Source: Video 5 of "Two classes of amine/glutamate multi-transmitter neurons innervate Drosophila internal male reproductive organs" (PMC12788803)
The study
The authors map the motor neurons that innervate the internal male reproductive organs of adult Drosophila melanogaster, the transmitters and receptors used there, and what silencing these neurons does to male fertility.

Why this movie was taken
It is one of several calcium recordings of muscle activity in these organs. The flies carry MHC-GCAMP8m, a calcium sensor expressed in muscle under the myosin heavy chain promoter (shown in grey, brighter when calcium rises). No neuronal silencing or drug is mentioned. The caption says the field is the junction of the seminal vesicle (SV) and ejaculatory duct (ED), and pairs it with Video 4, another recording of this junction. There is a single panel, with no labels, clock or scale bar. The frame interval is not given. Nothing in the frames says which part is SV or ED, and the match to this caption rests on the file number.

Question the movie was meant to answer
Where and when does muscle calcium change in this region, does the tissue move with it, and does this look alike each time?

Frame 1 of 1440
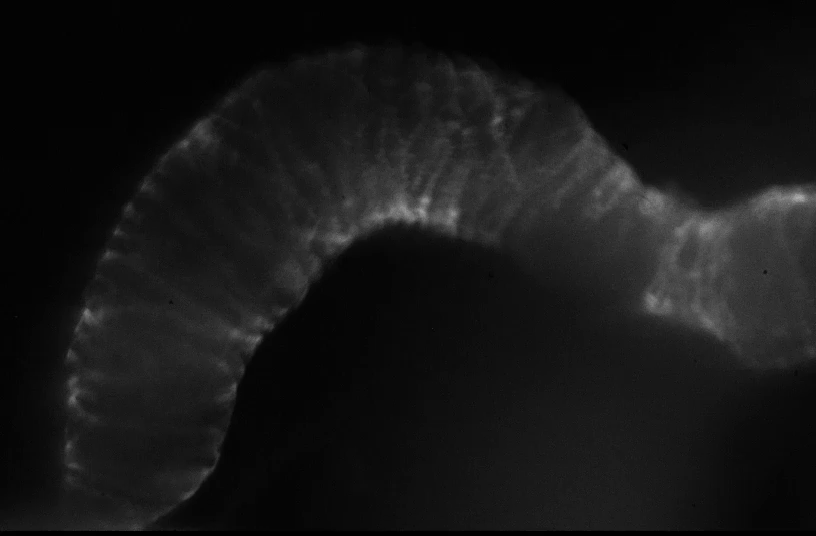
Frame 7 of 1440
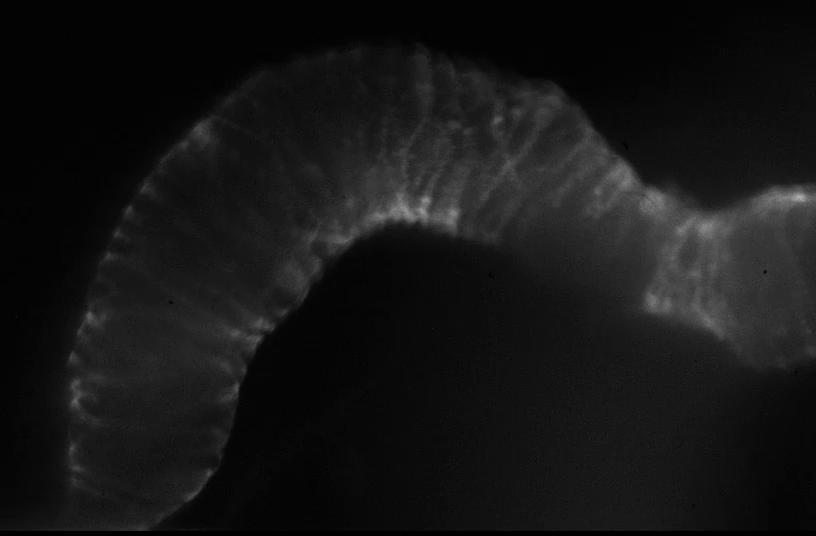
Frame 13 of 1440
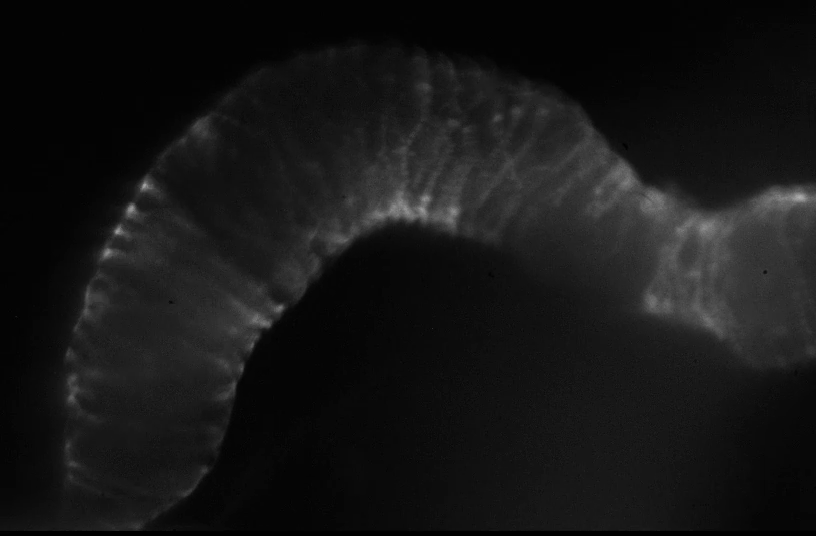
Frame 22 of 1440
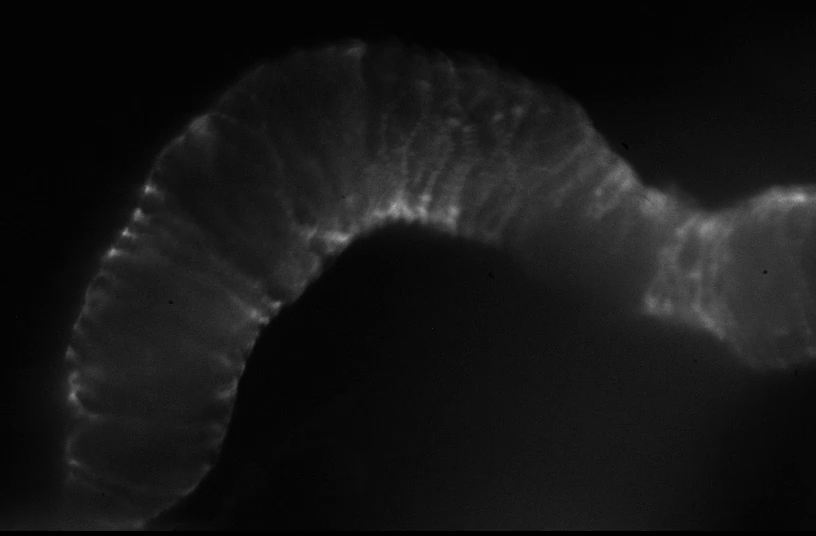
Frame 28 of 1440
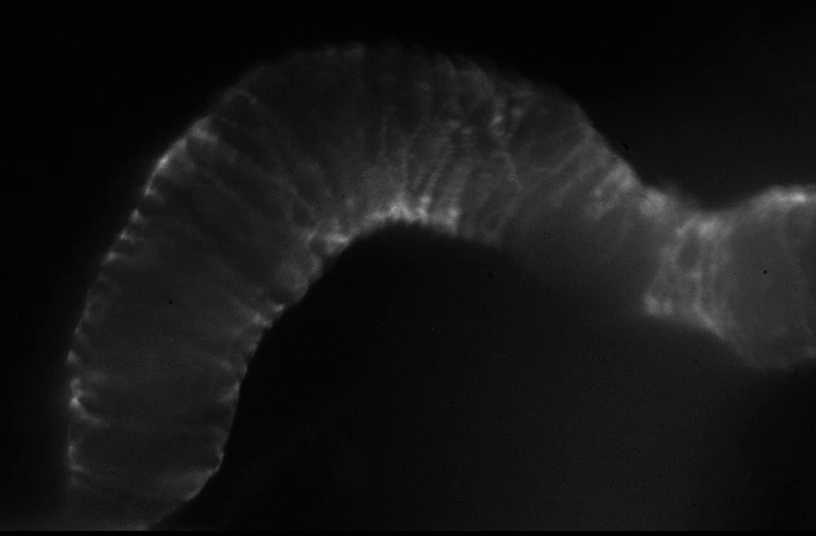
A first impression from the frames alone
The neck runs a slow, smooth calcium rhythm that is independent of the abrupt patch firing in the tube. The notes count 23 smooth rises at the neck corner, about 61 frames apart, throughout the movie. The tube meanwhile fires in abrupt steps, changes rate, pauses and weakens. Later rises often seem to pass across the neck toward the second compartment (clearest around frames 890 to 960). Two adjoining muscles with different kinetics and no phase locking suggest separate excitation systems. The neck could be a pacemaker or sphincter-like zone where waves toward the duct begin. That role is inference, because the anatomy is unlabelled and movement of the bands could add to the apparent travel.

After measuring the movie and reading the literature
Slow neck-corner calcium rhythm beside patchy fast tube
In one recording of a fly male reproductive organ, one corner of a narrow neck has slow, fairly regular calcium rises that show no detectable timing link to the abrupt, patchy firing of the neighbouring tube; nothing shows that it drives anything, and the field may not be the junction named in the caption.

What could not be tested comes first. There is no red reference, frame rate, anatomical label or nerve-cut preparation, so cause, mechanism and role of this rhythm are untested, and axial focus shift is not excluded.

What is seen is a real rhythm at the neck's inner corner in one movie. The corner brightens 23 times, about 62 frames apart with an interval CV of 0.22, although a strict threshold keeps 15 with CV 0.38. The rise is slow, 13 frames for 20-80%, against 2.7-3.8 frames in 8 of 9 tube zones. The ninth, on the inner bend, is slow too, so slow kinetics are not unique to the neck.

Motion does not easily explain it. After warping the tissue to a template the signal is almost unchanged (r 0.97), and the corner shifts by about a pixel roughly 10 frames after the calcium peak, as expected if contraction follows excitation. Estimated area covaries with brightness (r 0.79) in the direction opposite to squeezing, though flow may be biased by brightening. Pulsing glow from an unfocused structure barely correlates with the corner (r 0.16).

Independence holds as a negative result: 0 of 9 tube zones is coupled to the corner, while the same test finds two sides of one tube patch firing together (r 0.80). But only 5 of 36 tube-zone pairs are coupled to each other, so being unlocked is normal here. Two excitation systems do not follow.

Travel is weak. At +17 px 18 of 20 events lag the corner, but at +55 px only 9 of 20 do, mostly a run at frames 754-1111, and the search window favours positive lags. The middle of the neck leads rather than follows, and the second compartment is only weakly correlated. No wave passes into the tube. The pacemaker reading is therefore not supported.

The rhythm has no clear match in 0 of 4 other movies measured. In video 6, where narrow seminal vesicle ducts are recognisable, the junction fires abruptly every 30 frames. The tube in video 5 looks more like the accessory gland of video 9; this is inference from shape, but it means 'towards the duct' cannot be assumed.

The paper already proposes the seminal vesicle sphincter as an autonomous pacemaker and cites video 5 for a varying start site, without a trace that I found. In Rhodnius, three male tract organs each contract spontaneously after denervation. What is left as new is modest: a slow regular corner beside fast patches, unlocked, in one recording.

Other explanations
1. Specialised pacemaker or sphincter launching waves towards the duct (about 0.12). For: regular period; spread to +17 px in 18 of 20 events; a run at 754-1111 reaches +55 px. Against: only 9 of 20 events lag positively at +55 px, in a window favouring positive lags; mid neck leads; second compartment r 0.18-0.23; no wave enters the tube; the clear SV junction in video 6 is abrupt. Its causal test (ablation or nerve cut) was not possible.

2. Same muscle as the tube, blurred by defocus or by asynchronous fibres in one ROI (about 0.2). For: hazy widefield light; the other slow zone is also bright and hazy. Against: the corner spot is small, and its mean cycle is one symmetric hump. No sharper optical section exists to settle it.

3. Movement, focus change or background light (about 0.08). Against: r 0.97 after warping, displacement lags F, background r 0.16. For: estimated area covaries with F (r 0.79), and axial shift cannot be excluded without a red reference.

4. Anatomy differs from the caption (overlay, not exclusive; about 0.6, inferred from shape only). The banded curved tube resembles the accessory gland of video 9 more than the narrow SV ducts of video 6.

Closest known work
PMC12788803 (source, opened): nearest. Same sensor and movie; claims a sphincter pacemaker and uncoordinated activity elsewhere. Differs: no measurement, no slow/fast comparison, no phase test.
PMC10146185 (Rhodnius prolixus, opened): nearest independent paper. Seminal vesicle, accessory gland and ejaculatory duct are myogenic and contract spontaneously at 4.9-5.8 per minute with innervation severed. Differs: species, whole-organ impedance recording, no calcium and no neck.
PMC10844222 (abstract only, not opened): mouse internal anal sphincter has multiple myogenic calcium-wave pacemakers.
PMC12324174 (preprint of the source, seen in search only).
Norville et al. 2010 (fly ED waves after nerve cut) is known only as cited in the source; not returned by my search.
Left as new: in one fly recording, a slow regular corner rhythm beside abrupt patches within one organ, with no detected locking.

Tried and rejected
Parallel optical flow crashed for lack of memory and was rerun serially. Compression as the cause of brightening: disfavoured, estimated area goes up with F. Background bursts as the cause: disfavoured, r 0.16. Phase locking to the tube: not found in 0 of 9 zones coupled, with a positive control that was found. Steady propagation from neck to second compartment: not supported (9 of 20 events at +55 px; mid neck leads). A wave leaving the neck into the tube: not seen in the unwrapped kymograph. An earlier draft placed the clearest travel at frames 892-1183; the per-event list gives 754-1111. Side check in video 6: 40 junction pulses against 6 duct waves, 0-33 frames after the last pulse, so not one-to-one; conduction delay to the mid-duct ROI is unknown.

